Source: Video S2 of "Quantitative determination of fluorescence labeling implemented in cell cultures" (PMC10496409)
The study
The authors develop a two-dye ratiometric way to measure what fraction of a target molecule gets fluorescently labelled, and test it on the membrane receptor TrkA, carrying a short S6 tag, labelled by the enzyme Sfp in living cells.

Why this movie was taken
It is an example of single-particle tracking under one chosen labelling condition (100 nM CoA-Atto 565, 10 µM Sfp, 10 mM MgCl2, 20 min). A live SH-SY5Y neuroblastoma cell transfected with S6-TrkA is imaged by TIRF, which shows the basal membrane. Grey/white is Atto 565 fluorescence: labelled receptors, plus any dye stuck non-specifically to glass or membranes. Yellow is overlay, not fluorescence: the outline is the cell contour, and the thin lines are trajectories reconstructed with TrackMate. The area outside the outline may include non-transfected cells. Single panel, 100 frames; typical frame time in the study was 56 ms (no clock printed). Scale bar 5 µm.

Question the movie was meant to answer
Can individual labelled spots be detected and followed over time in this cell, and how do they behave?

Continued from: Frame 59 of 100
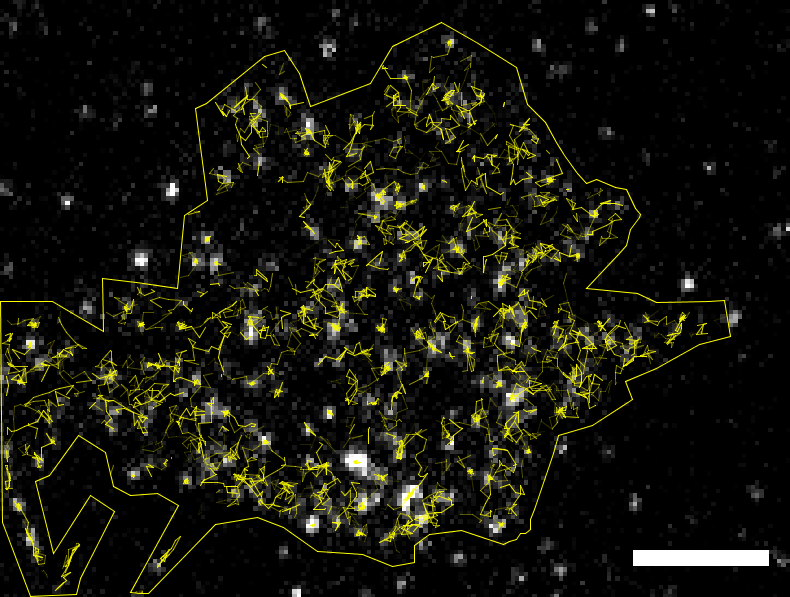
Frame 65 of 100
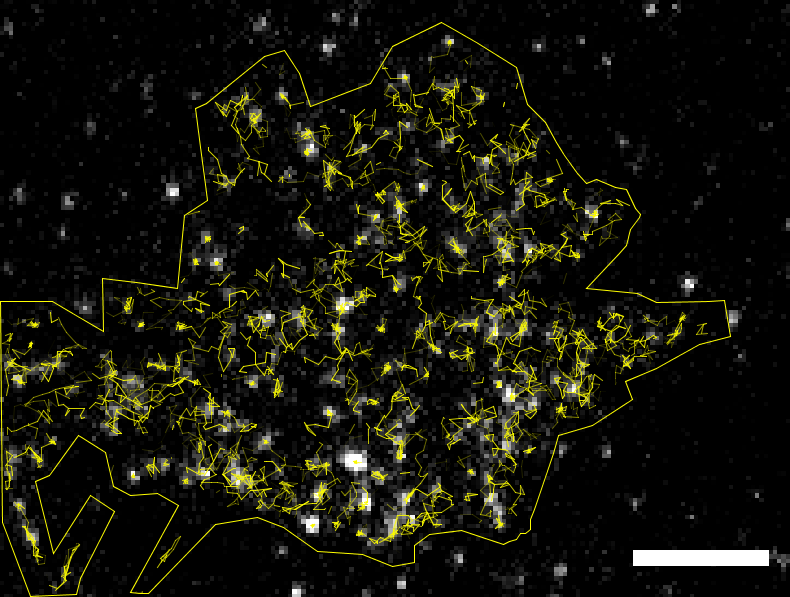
Labelled molecules keep gathering and separating in the basal membrane over another 0.34 s or so. The elongated emitter near the lower margin, right of the brightest spot, stays bright through frame 60, then dims and spreads from frame 61 into a loose, shifting group by frame 65. Its lifetime of only about 0.3 s favours receptors briefly sharing a confining site over a stable TrkA complex, though bleaching could contribute.

In mid-cell, diffuse light at frame 64 sharpens into a bright emitter by frame 65, as a slowing receptor or a fresh overlap would, too recently to tell which. The small emitter above and left of the brightest spot still holds its place, as does the one near the lower margin to its left, fitting longer confinement or stuck dye.

The brightest spot stretches toward a neighbour at frame 60 and is compact again by frame 61, probably a passing molecule. Beside the cell's left flank, a spot on the glass that had kept a steady brightness is at half strength in frame 64 and gone by frame 65. A single dye bleaching during that exposure, or two in quick succession, would do this.

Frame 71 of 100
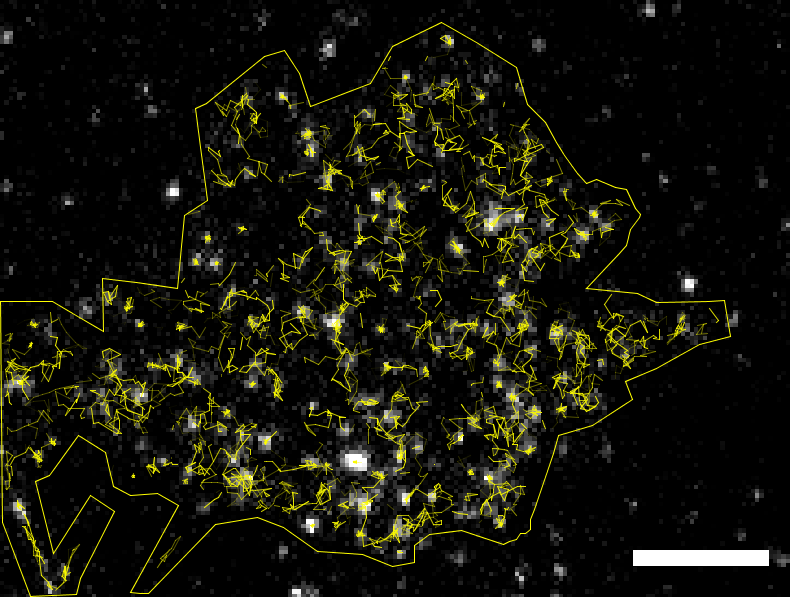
Labelled molecules keep passing through brief shared stops in the basal membrane over another 0.34 s or so. The mid-cell emitter that sharpened at frame 65 dims within one frame, leaving two weaker emitters just under 1 µm apart. At frame 68 the light between them forms one bright, elongated emitter, which becomes compact by frame 71. Two receptors drawing close would do this, although crowding explains it as well as binding.

Low in the right half, the recurring bright site is occupied through frame 68, then its light spreads and weakens, as expected if receptors leave, though bleaching could contribute. Higher on that side, light condenses into a bright, irregular patch at frames 70-71. It is centred on the place where a sharp molecule was held around frames 16-25, so one site may have been filled again.

Two long-held emitters are lost. The small one above and left of the brightest spot, in place since about frame 2, leaves its site after frame 66, and the one at the base of the lower-left processes goes between frames 69 and 70. Bleaching or escape after nearly 4 s could explain either. The brightest spot and the sharpest spots beside the cell remain fixed.

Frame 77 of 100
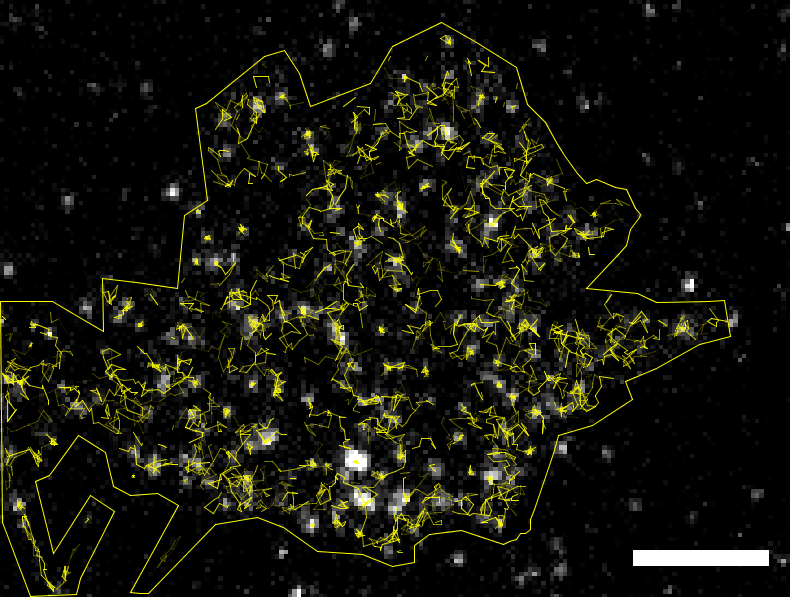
TrkA in the basal membrane keeps entering and leaving short-lived stops over another 0.34 s or so. The irregular patch on the upper right side resolves at frame 72 into two emitters. One soon disappears, while the other stays through frame 77 within about 0.03 µm of the place held around frames 16-25. Such exact return fits a fixed trap that captures receptors, but also one stuck dye that had gone dark and recovered.

The molecule near the upper right margin, held since about frame 2, weakens and is missing from frame 74 to the end of this interval, through bleaching, a dark dye state or escape.

In the lower left of the cell body, a bright emitter appears at frame 72, shifts by about half a micrometre at frame 73, then fades by frame 77, as a receptor that slows and then escapes or bleaches would. Just below the brightest spot, shifting light gathers into a bright, elongated emitter by frames 76-77. Several receptors probably overlap there, but binding cannot be inferred yet. A bright spot high in the cell stands out only at frame 77.

The brightest spot stays fixed, as do the two sharp spots flanking the cell, so the stage remains steady.

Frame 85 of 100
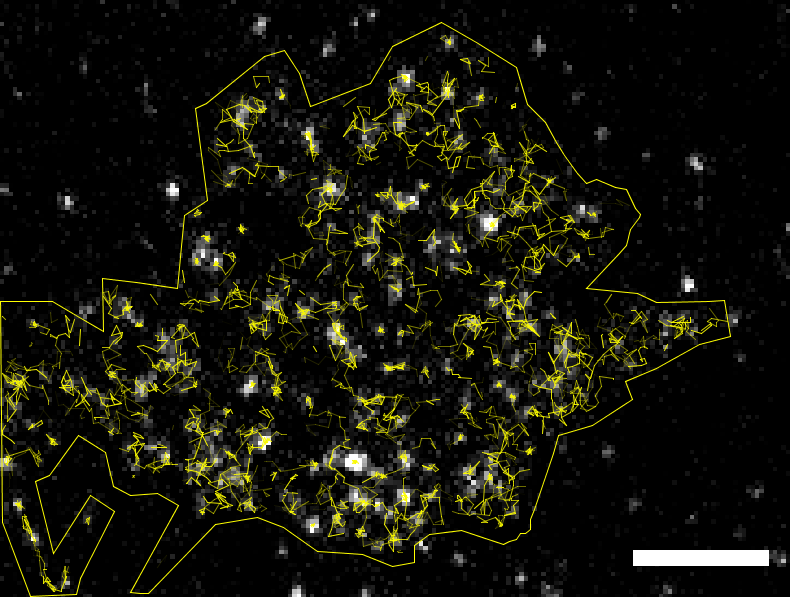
Labelled molecules keep cycling between free diffusion and short stops over another 0.45 s or so. Just below the brightest spot, the elongated emitter weakens by frame 78 and spreads into a row of separate, dimmer spots by frame 80, so that overlap was brief and gives no support for a stable TrkA complex. Low in the right half, a broad bright group around frames 80-82 likewise loosens into weak emitters by frame 85.

The compact emitter on the upper right side dims around frames 81-82, then roughly doubles in brightness at the same site by frames 84-85. A second receptor arriving would do this; reduced blur or dye blinking is also possible. Near the upper right margin, light returns from frame 79 to the exact place that had emptied at frame 74. One dye that went dark for about 0.3 s is the simplest reading, though a trap refilled by another receptor would look the same. Left of the upper mid-cell, another emitter stays near one place from about frame 80, as a receptor entering confinement would.

In mid-cell, light repeatedly stretches along a strip over 1 µm long, perhaps because receptors share an elongated confining region, though chance alignment is possible. The brightest spot stays fixed.

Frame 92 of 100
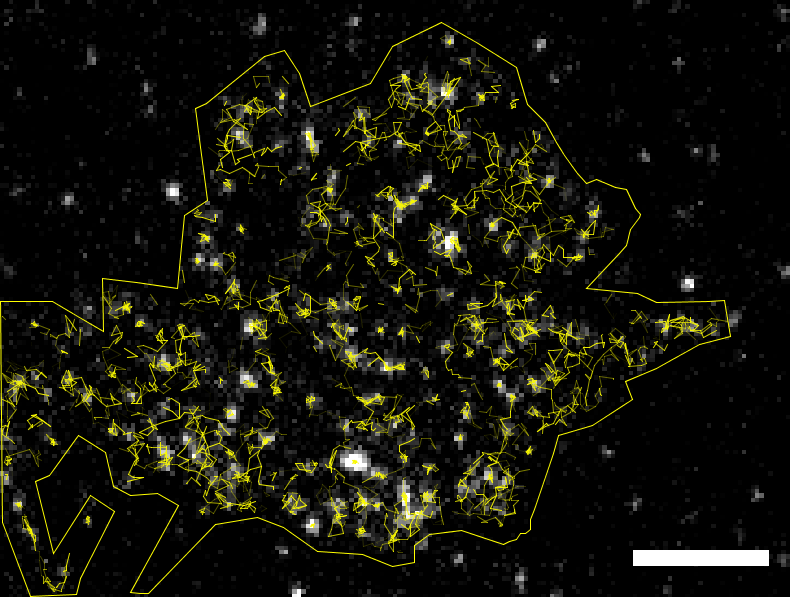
Labelled molecules keep trading places between brief shared sites and free diffusion over another 0.39 s or so. The very bright emitter on the upper right side weakens from frame 86 and by frame 89 has fallen to less than half its peak, about the level it had before it brightened, where it stays through frame 92. One of two molecules at the site probably left or bleached while the other remained. About 1.5 µm toward mid-cell, diffuse light already present at frames 86-87 condenses into a bright, irregular emitter by frame 90 and remains there at frame 92. Because both were visible together, this is more likely other receptors slowing or overlapping than one molecule moving between sites.

Below and right of the brightest spot, a broad bright patch at frame 89 draws out into a strip over 1 µm long by frames 91-92, as expected if several molecules separate within it. The mid-cell strip dims by frame 89, through dispersal or bleaching, which weakens the idea of a lasting elongated confining region there. To its left, one emitter stays near its place, fitting longer confinement or stuck dye. The brightest spot remains fixed.

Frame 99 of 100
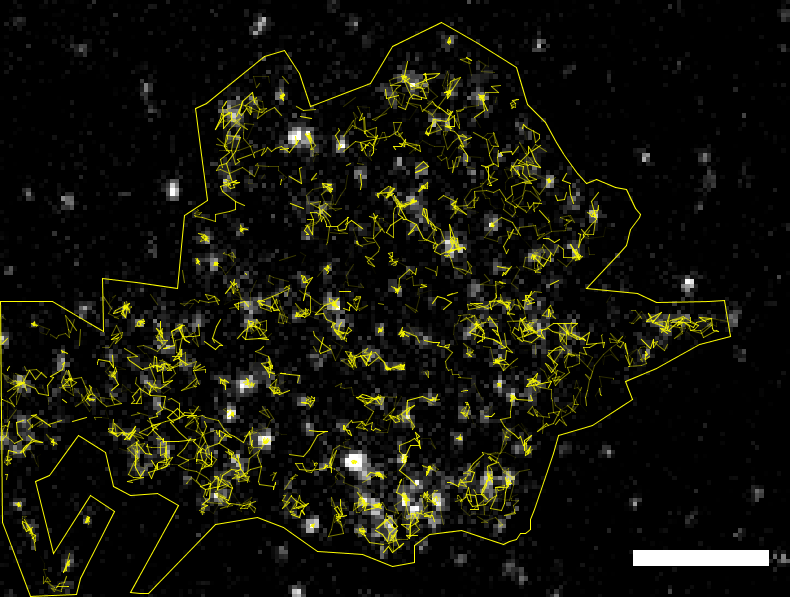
TrkA in the basal membrane keeps its mixture of diffusion and brief stops to the end, over another 0.39 s or so. At the notch between the two upper lobes, an emitter already held before this interval broadens at frame 94, is clearly brighter at one place by frames 95-98, and begins to fade and broaden by frame 99. A second labelled molecule that joined and then left or bleached would do this. Right of mid-cell, the irregular emitter dims from frame 94 but its site remains occupied, through partial departure or bleaching. The strip near the lower margin breaks into a shifting group of separate emitters, again favouring crowding over a stable complex.

Left of mid-cell, one bright emitter is lost at frame 94, while two others below it hold their sites, fitting longer confinement or stuck dye. The brightest spot stays fixed.

Individual labelled molecules can thus be followed, but often only briefly, and crowding limits what these tracks reveal about dimerisation.

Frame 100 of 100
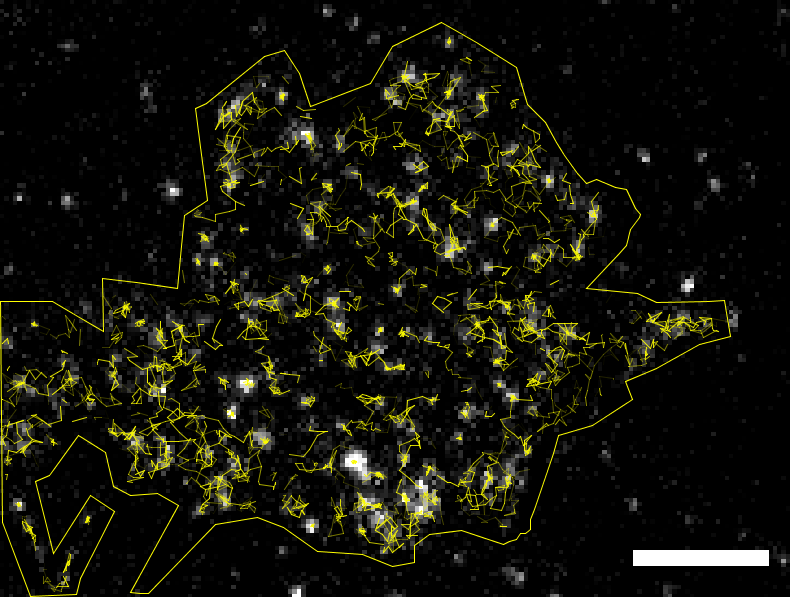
Over this last interval, about 0.06 s, labelled molecules shift only locally, and the basal membrane shows no new overall behaviour. Near the lower margin, separate emitters right of the brightest spot blur into one broad patch, as receptors moving within a crowded area would. A sharp emitter to the left of the brightest spot dims and broadens, but it had stood out only at frame 99 and its site has been occupied throughout the movie, so flicker, or a neighbour passing over a held molecule, is likelier than release. The brightest spot and the emitters held left of mid-cell keep their places, as do the sharp spots flanking the cell.

The movie therefore shows that labelled spots can be detected and followed in this cell. Many behave as diffusing TrkA with brief stops probably would, while about twenty sites under the cell stay occupied almost throughout and could hold confined receptors or stuck dye. The shared gatherings mostly disperse within a second, so they give no clear evidence of stable dimers.

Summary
TrkA is a receptor embedded in this neuroblastoma cell's plasma membrane. Sfp attached Atto 565 to its S6 tag, so tagged receptors in the basal membrane should appear as moving spots. By about 0.1 s (frame 3, assuming 56 ms per frame), many labelled molecules had taken steps of a few tenths of a micrometre without a shared heading, as expected for Brownian diffusion. By 0.5 s (frame 10), mobile and held molecules coexisted, and this mixture lasted until about 5.5 s. Some molecules stopped for a few frames and then disappeared from their sites, through escape from confinement or bleaching. Others gathered into bright patches: one near the lower margin lasted from about 1.7 to 2.4 s (frames 32-43), dispersed, and formed again in the same place around frames 56-60. The brightest object stayed fixed, dimmed slowly, and gained a bulge by about frame 41 that it lost between frames 43 and 44. The number of spots detected in the cell barely fell, from about 150 to 140 per frame, and mobility was similar early, midway and late.

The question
The movie answers the question partly. It clearly shows that individual labelled spots can be detected and followed: tracks appear by frame 3 and fill the cell by frame 18. Behaviour is mixed. The mobile light spreads at roughly 0.6-0.7 µm²/s if frames are 56 ms apart, a rough whole-cell estimate. In other work at low expression, most unstimulated TrkA moved as monomers at about 0.5 µm²/s, about 20% were much slower and about 4% almost immobile [PMC4307343]. Fixed spots outside the cell rule out stage drift. Identity and interaction stay uncertain: crowding and steps over 1 µm suggest wrong links, still spots could be stuck dye, and merged patches disperse (frames 43-47, 77-80), giving no clear evidence of stable dimers.

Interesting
1. Two sites emptied and then lit up again at the same point, within about 0.03 µm. One on the upper right side is held in frames 16-26, mostly dark until 69, and held again from 70 to 100. One near the upper right margin is empty only in frames 74-78. A fixed membrane trap may recapture receptors, or one stuck dye may go dark and recover. I am confident in the return, not in its cause. Imaging clathrin or actin alongside TrkA, plus fixed-dye controls, would separate these.

2. About 21 sites under the cell stay occupied in at least 90% of frames, including three at the left flank. The surroundings hold about 14 in a similar area, so dye adsorbed to glass could account for more than half of the still sites, if it sticks equally under the cell. In related labelling, some adsorbed dye dots were always visible around labelled cells [PMC7426934]. Confidence is moderate. The same labelling on untransfected cells, with an adhesion marker, would test it.

3. The brightest object gained nearly a fifth more light around frames 36-38, kept it until frame 43 and then lost it, probably as another molecule stopped against it. It also dimmed by about a quarter over the movie. It may contain several dyes, as in a receptor cluster, a tethered vesicle or an aggregate. Confidence is moderate for several dyes and low for which structure, because its centre saturates the display. Unsaturated bleaching-step counts and a vesicle marker could help.

